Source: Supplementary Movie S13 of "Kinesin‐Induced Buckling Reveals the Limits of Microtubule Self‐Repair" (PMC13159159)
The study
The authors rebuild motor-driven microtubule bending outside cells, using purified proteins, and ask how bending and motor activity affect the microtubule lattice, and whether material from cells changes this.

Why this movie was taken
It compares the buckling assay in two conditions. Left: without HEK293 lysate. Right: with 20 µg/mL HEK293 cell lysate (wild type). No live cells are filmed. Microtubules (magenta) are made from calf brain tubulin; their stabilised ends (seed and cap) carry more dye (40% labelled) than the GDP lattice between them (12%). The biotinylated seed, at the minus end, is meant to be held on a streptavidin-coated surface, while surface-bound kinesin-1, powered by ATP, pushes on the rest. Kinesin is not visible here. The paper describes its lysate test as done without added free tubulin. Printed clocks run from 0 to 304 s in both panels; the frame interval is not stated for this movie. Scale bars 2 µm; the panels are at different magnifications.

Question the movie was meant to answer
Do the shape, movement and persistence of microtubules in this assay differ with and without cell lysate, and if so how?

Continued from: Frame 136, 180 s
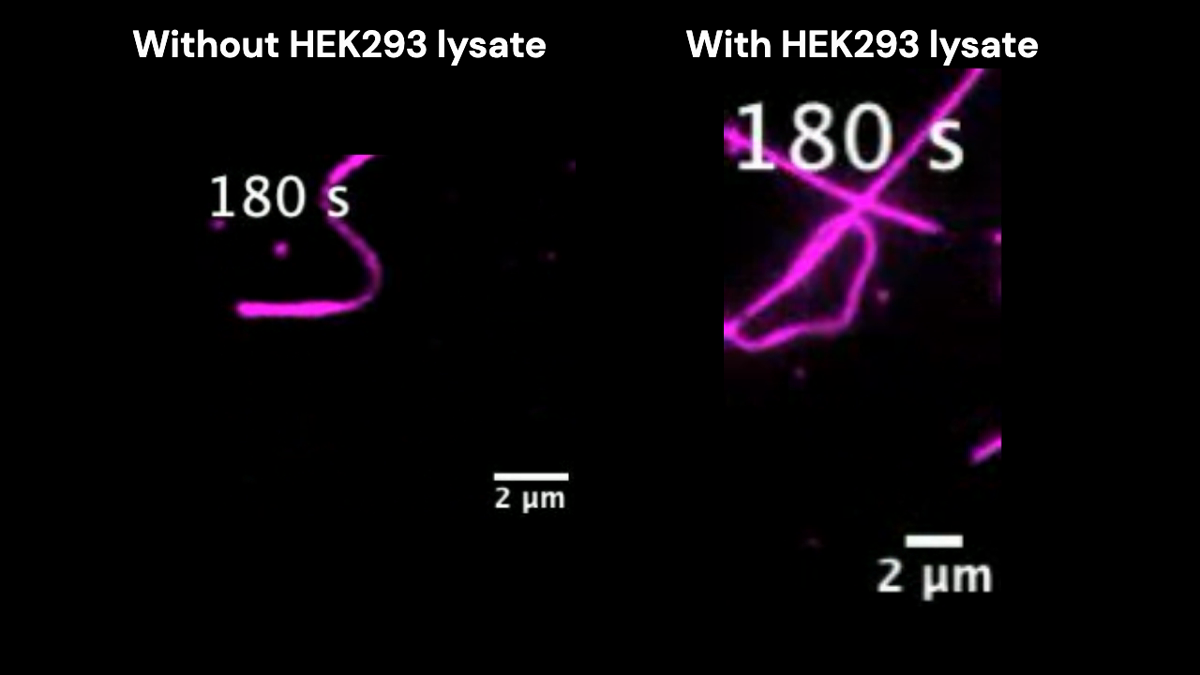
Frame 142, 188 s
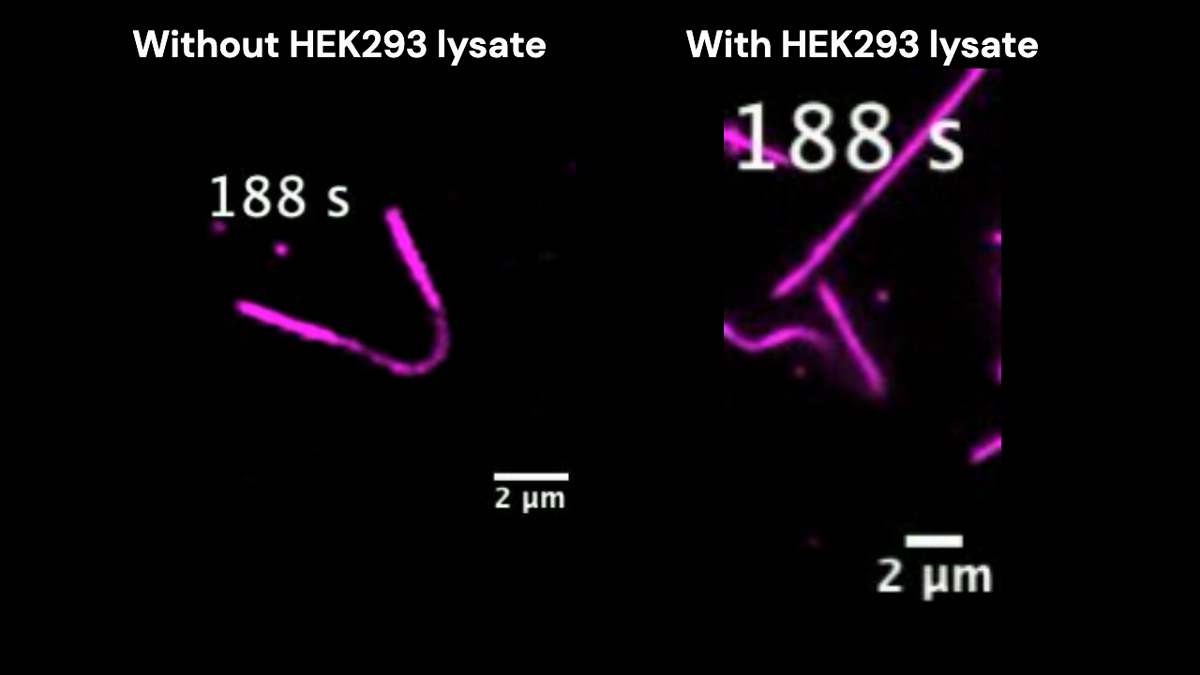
Without lysate, the counter-bend unfolds in a step. The S barely changes until 182 s, then by 184 s the cap has swung through roughly 70° and the seed has pivoted about 20° around its held tip. Such speed suggests stored bending energy released as some motors let go. Kinesin then feeds the cap lattice-first at 0.5–0.7 µm/s into a single U. The whole filament is back in view at about 10 µm, so it lost no visible length while partly hidden.

With lysate, the free end emerges from beside the glider and is drawn back, and the lattice folds into a hairpin about 0.6 µm in radius, continuous through 186 s. By 188 s a hazy gap replaces that bend while the arm beyond swings sideways. Earlier gaps closed again, so lift-off or blur is likelier than a break, which remains possible. The glider's trailing end clears the held part at about 0.7 µm/s, again without lasting adhesion. The long neighbour's end keeps withdrawing steadily, as an intact glider would.

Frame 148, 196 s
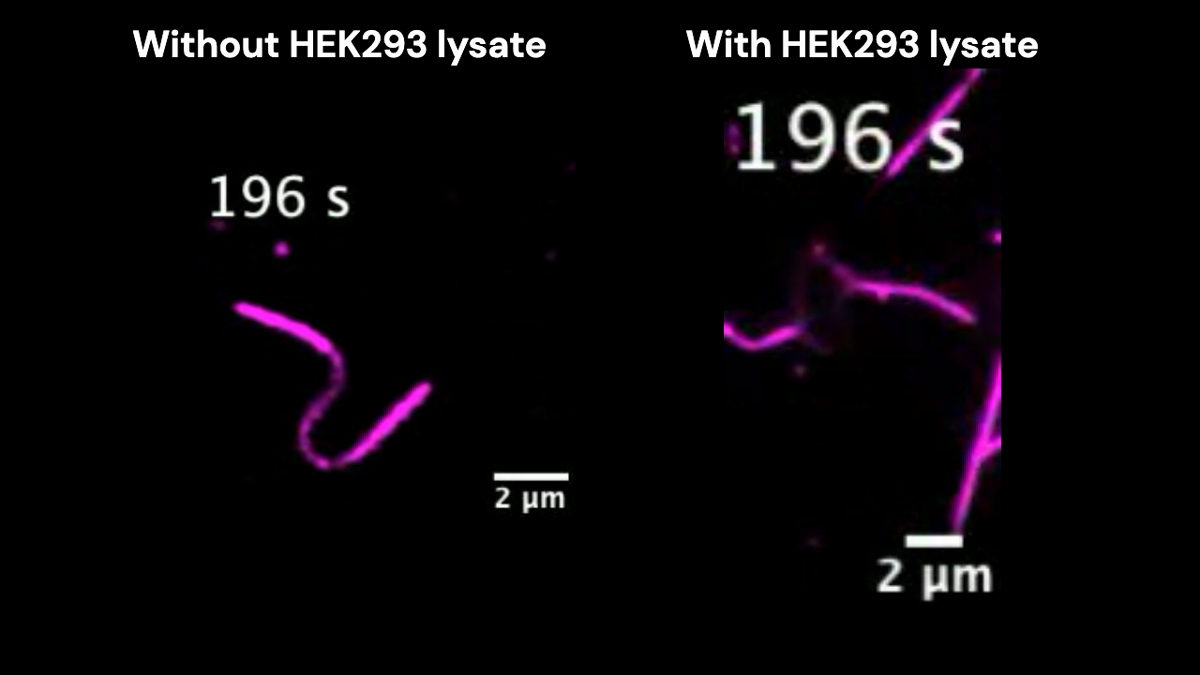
With lysate, the gap at 188 s was not a break: two seconds later one continuous teardrop spans it. The teardrop unrolls as its free end sweeps outward at roughly 1 µm/s, faster than gliding and probably partly elastic recoil. Meanwhile, the lattice folds near the held part, making turns of about 0.6 µm radius by 194 s. At 196 s those turns are replaced by a gap crossed by faint strands, which favours a lifted or whipping lattice over severing. The glider that crossed the held part withdraws at 0.6–0.8 µm/s, and a newcomer glides over another microtubule at about 0.65 µm/s without stopping, so kinesin remains active.

Without lysate, the cap swings about 40° in 2 s, then advances lattice-first at 0.6–0.8 µm/s. Compression bows the seed until 194 s; it partly straightens as the GDP lattice takes up a tight S, bending at about 0.7 µm radius. The seed tip holds and length stays near 10 µm. Neither condition shows a survival advantage yet.

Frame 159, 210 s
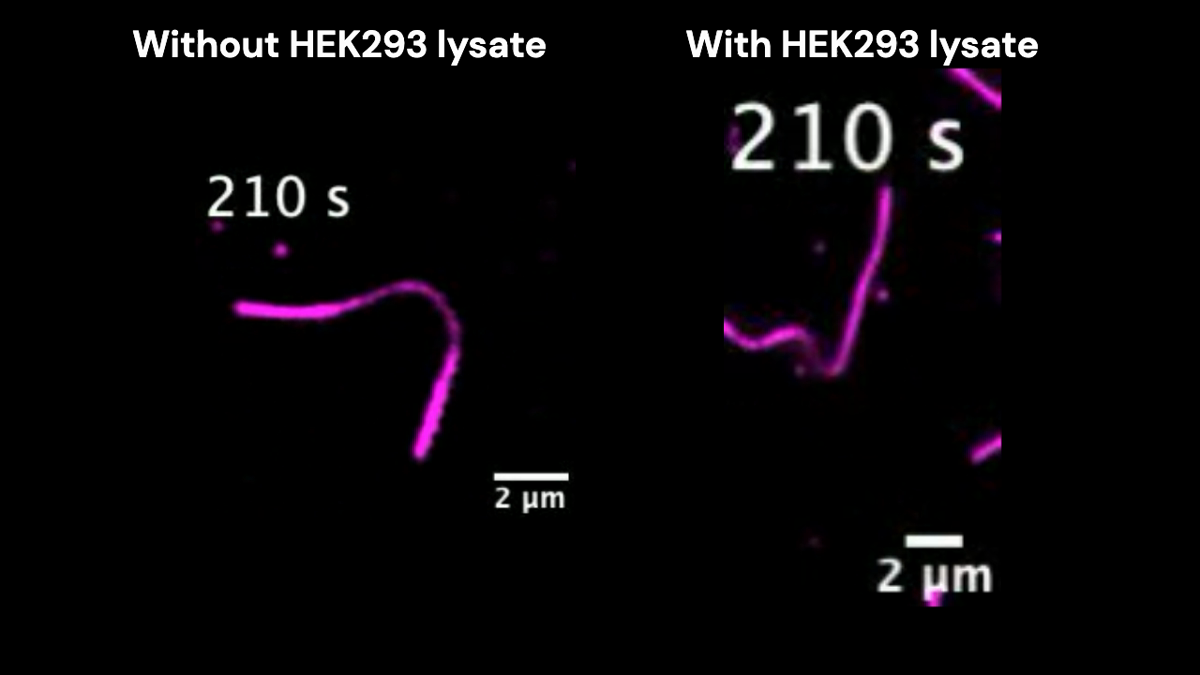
Both buckles store bending energy under kinesin drive, then release it faster than the motors walk. Without lysate, the cap swings through about 165° by 204 s. Its load bends the seed sharply near the held tip at 202 s, as if that stretch resists pivoting. Two seconds later the seed is straight, the S has become a hook, and the cap's inner end has jumped about 2.5 µm. That is roughly twice gliding speed, so elastic recoil probably helped. The cap then slows and nearly stalls by 210 s. Length remains near 10 µm.

With lysate, a continuous S spans the 196 s gap by 198 s, so that lattice had not broken. Kinesin draws the free end in at 0.6–0.8 µm/s until the buckle springs open into a dim arc at 204 s, its end moving at 1.8 µm/s or more, probably partly off the motors. By 210 s renewed compression makes a sharp turn near the held part. A glider clears a nearly stationary microtubule at about 0.7 µm/s, so their crossing forms no lasting link. Both buckled lattices persist.

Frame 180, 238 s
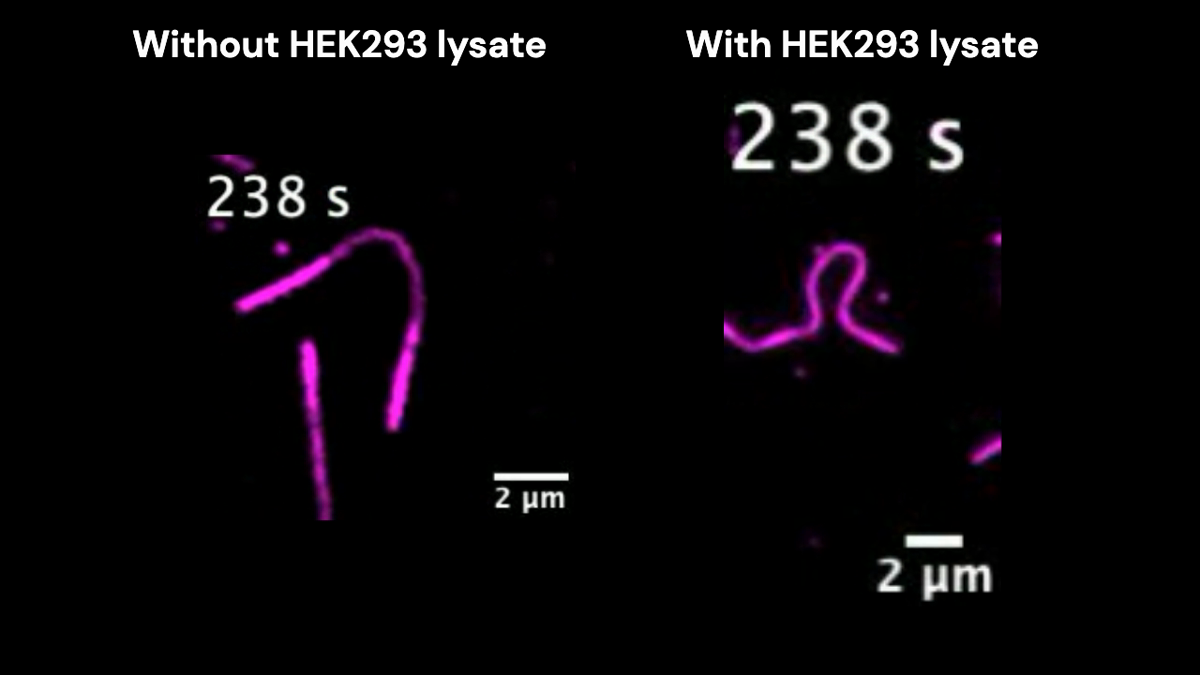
Both lattices go through another beat intact. Without lysate, the stall lasts until 214 s; the cap's outer tip then jumps forward at about 0.9 µm/s and continues at 0.5–0.7 µm/s as the lattice folds into an S. Between 234 and 238 s the S opens into a hook and the tip sweeps about 4 µm, faster than gliding, probably with elastic recoil. A second microtubule, its brighter, presumably capped end trailing, crosses the seed at 0.6–0.8 µm/s without sticking. The seed bends during the crossing, then straightens about 30° away around its held tip; compression alone has done this before. Length stays near 10 µm.

With lysate, the bend beyond the held part turns hazy from about 212 s, and the free end slows from about 0.4 µm/s to a near stall between 220 and 228 s. Haze that lasts while the filament hardly moves means a stretch lifted out of focus, not motion blur, and fewer engaged motors there would also explain the stall. By 230 s one continuous teardrop spans that gap, so it was not a break, and renewed drive folds it through a double bend into an open loop. Persistence remains equal.

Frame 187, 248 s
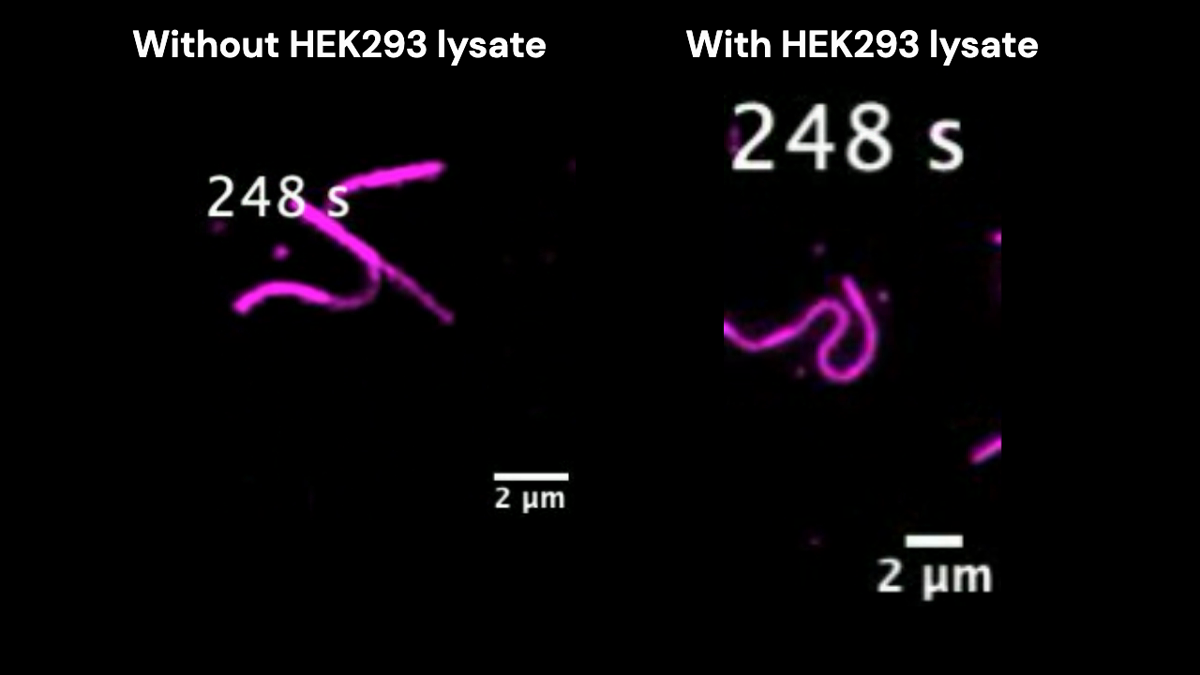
Kinesin drives both held microtubules through another stroke, and each lattice is compressed again toward its anchor. Without lysate, the cap feeds in at a steady 0.7–0.8 µm/s until 244 s, then swings by nearly 100° in 4 s. The load first sharpens the turn beside the seed; by 246 s it arches the seed through about 50° around its held tip. A second glider crosses that turn just before the seed arches, so it may have added a sideways push, but it keeps moving at 0.7–0.85 µm/s without sticking. Its leading end is dim, with no obvious bright seed, so it may be a broken-off piece, though no break was seen. The clock and the glider hide part of the buckled lattice, so its continuity is unconfirmed.

With lysate, the teardrop unrolls into an S as its end flicks outward at up to 1.2 µm/s, blurring at 244 s. Motors then draw it in at about 0.7 µm/s, folding two bends under 1 µm in radius. That lattice remains continuous.

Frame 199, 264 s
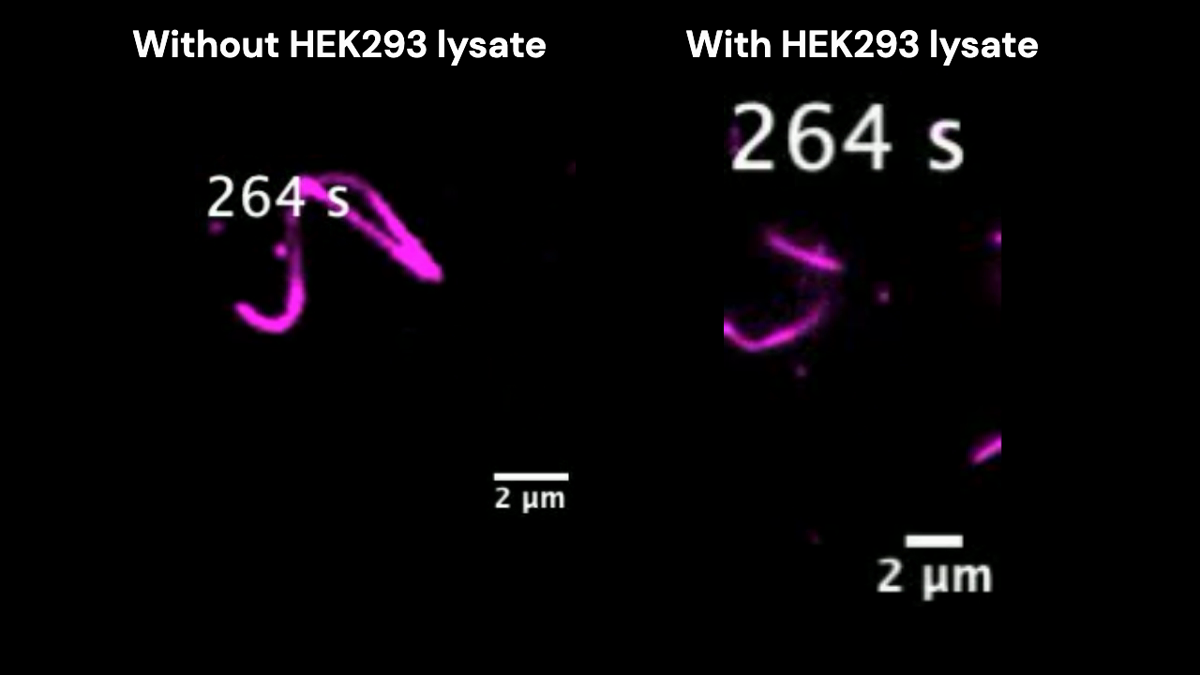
Without lysate, kinesin drives another buckle-and-snap cycle, then puts the seed into its sharpest bend so far. At 256 s the whole filament is visible as a continuous S about 10 µm long, so the stretch hidden at 248 s had not broken. By 258 s the cap's outer tip has swept about 4 µm while its inner end barely moved: stored bending energy, not motor stepping, probably powered that swing. Kinesin then draws the cap lattice-first at about 0.7 µm/s, and by 264 s the seed hooks through roughly 130° with its tip still held. The crossing glider separates intact. Another, bright at both ends, glides in at about 0.8 µm/s and overlies the cap.

With lysate, the free end flicks outward at about 1.1 µm/s by 252 s. The lattice then closes into a self-crossing loop, about 0.7 µm in radius by 260 s. At 264 s haze separates the held part from a straight segment about 2.7 µm long. Lift-off or blur remains likelier than a break, since earlier gaps closed again, but this frame cannot exclude one.

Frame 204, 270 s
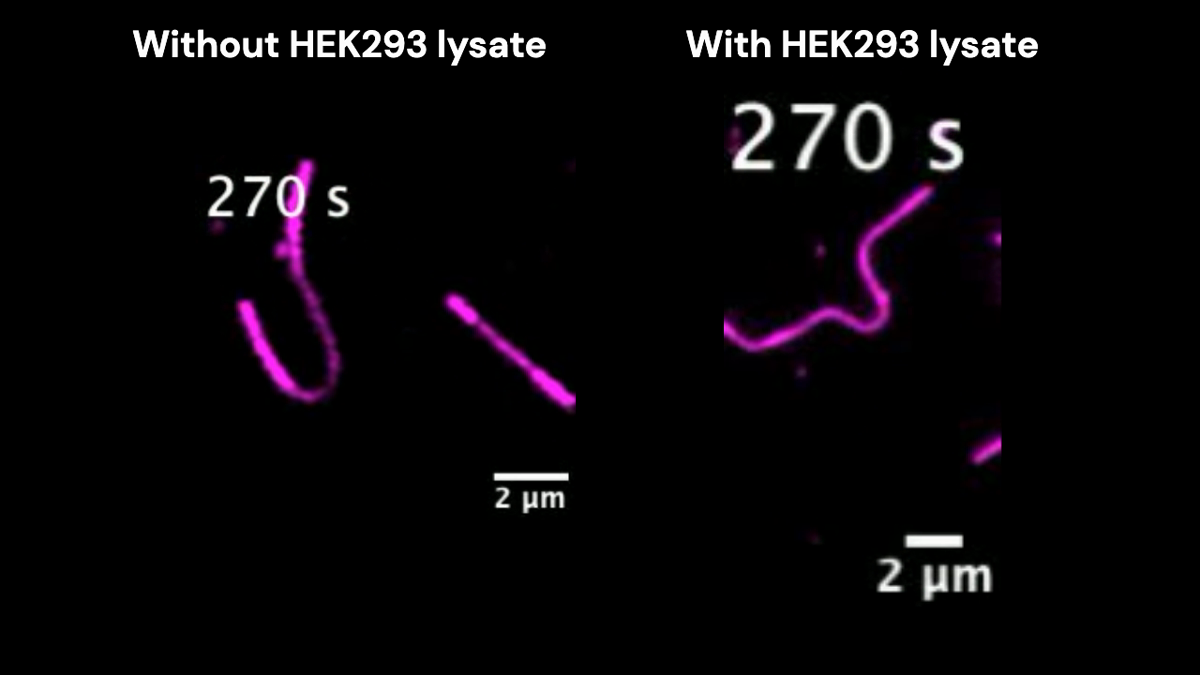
Both lattices relax from severe bends without breaking, but they unload differently. Without lysate, the seed's 130° hook opens into a straight stretch by 270 s, and the main bend passes into the GDP lattice as a U about 0.6 µm in radius. Kinesin keeps feeding the cap lattice-first at 0.7–0.8 µm/s while the cap swings through about 130°. The seed's tip stays held and the filament remains about 10 µm long, so even this hook was largely elastic. The glider leaves the cap intact at about 0.8 µm/s; its leading end, presumably a biotinylated seed, is evidently not held.

With lysate, a continuous, nearly straight lattice spans the 264 s gap by 266 s, ruling out a break there. Its outer part springs outward at more than 2 µm/s, well above gliding speed, probably by elastic recoil after motors detached. Renewed compression folds it into a serpentine with bends under 1 µm in radius. Persistence remains equal.

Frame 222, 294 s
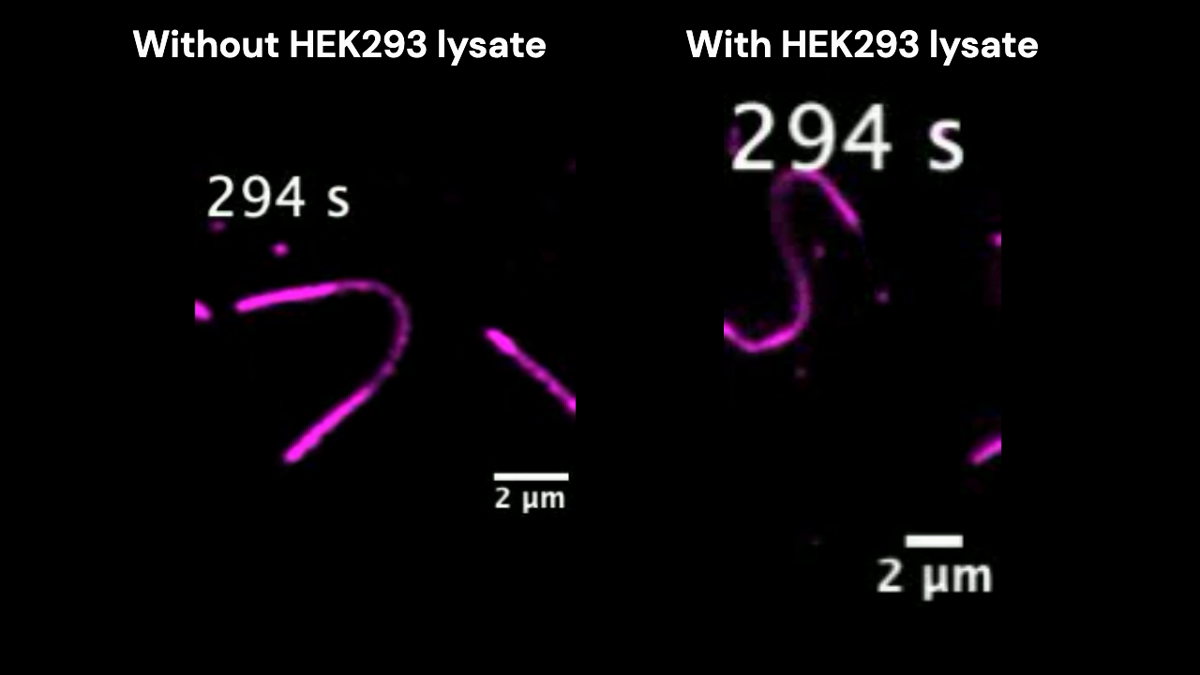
Kinesin takes both lattices through another stroke, and neither breaks. Without lysate, the cap's outer tip moves at 0.5–0.6 µm/s until 286 s as a U folds into an S. Curvature first concentrates in a sharp turn beside the seed, then bows the seed itself. By 290 s the seed has straightened and pivoted about its held tip, while the cap's outer tip has swept roughly 4.5 µm and turned about 135°, so stored bending energy probably helped. The cap then slows to about 0.4 µm/s; the filament remains near 10 µm long.

The glider advances until 276 s, slips back about 0.4 µm by 278 s, then stays straight and still. Its out-of-view leading seed may have caught and rebounded, so my "evidently not held" applied only while it glided; too few engaged motors is an alternative. The beating neighbour rules out general ATP loss.

With lysate, tight folds about 0.6 µm in radius unroll into an arch as the free end moves outward, then motors draw it in at 0.3–0.4 µm/s. The arch's limb stays dim from 284 s although it moves slowly, so it has probably lifted off the surface; it remains continuous, so persistence remains equal.

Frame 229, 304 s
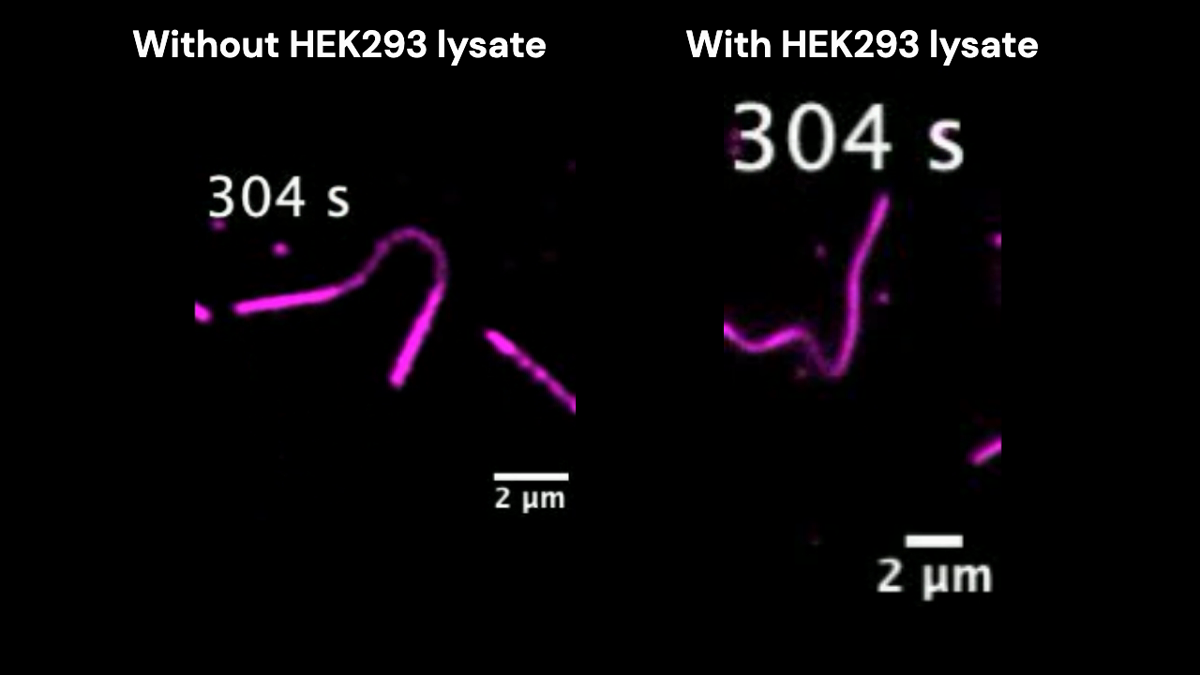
Kinesin drives one last stroke in each panel, and both held microtubules end the movie in one piece. Without lysate, the cap nearly stalls until 296 s, then jumps forward at about 0.7 µm/s, kinking the GDP lattice beside it. By 300 s the kink has opened and the cap has turned by about 35°. Motors then feed it lattice-first at 0.4 µm/s, making an S beside the straight, held seed. Length is still near 10 µm. The neighbour remains straight and still; a caught seed alone should let motors buckle it, so few engaged motors seems likelier.

With lysate, the arch springs open by 298 s, its free end moving at about 2 µm/s, probably recoil after motors detach. Kinesin then draws that end in at up to 0.7 µm/s, folding the lattice near the held part; the new bend is faint but traceable.

Over 304 s, neither condition shows a persistence advantage. One buckled filament each, with uncertain free length on the lysate side, cannot tie beat differences to lysate, and this labelling cannot reveal small-scale lattice damage or repair.

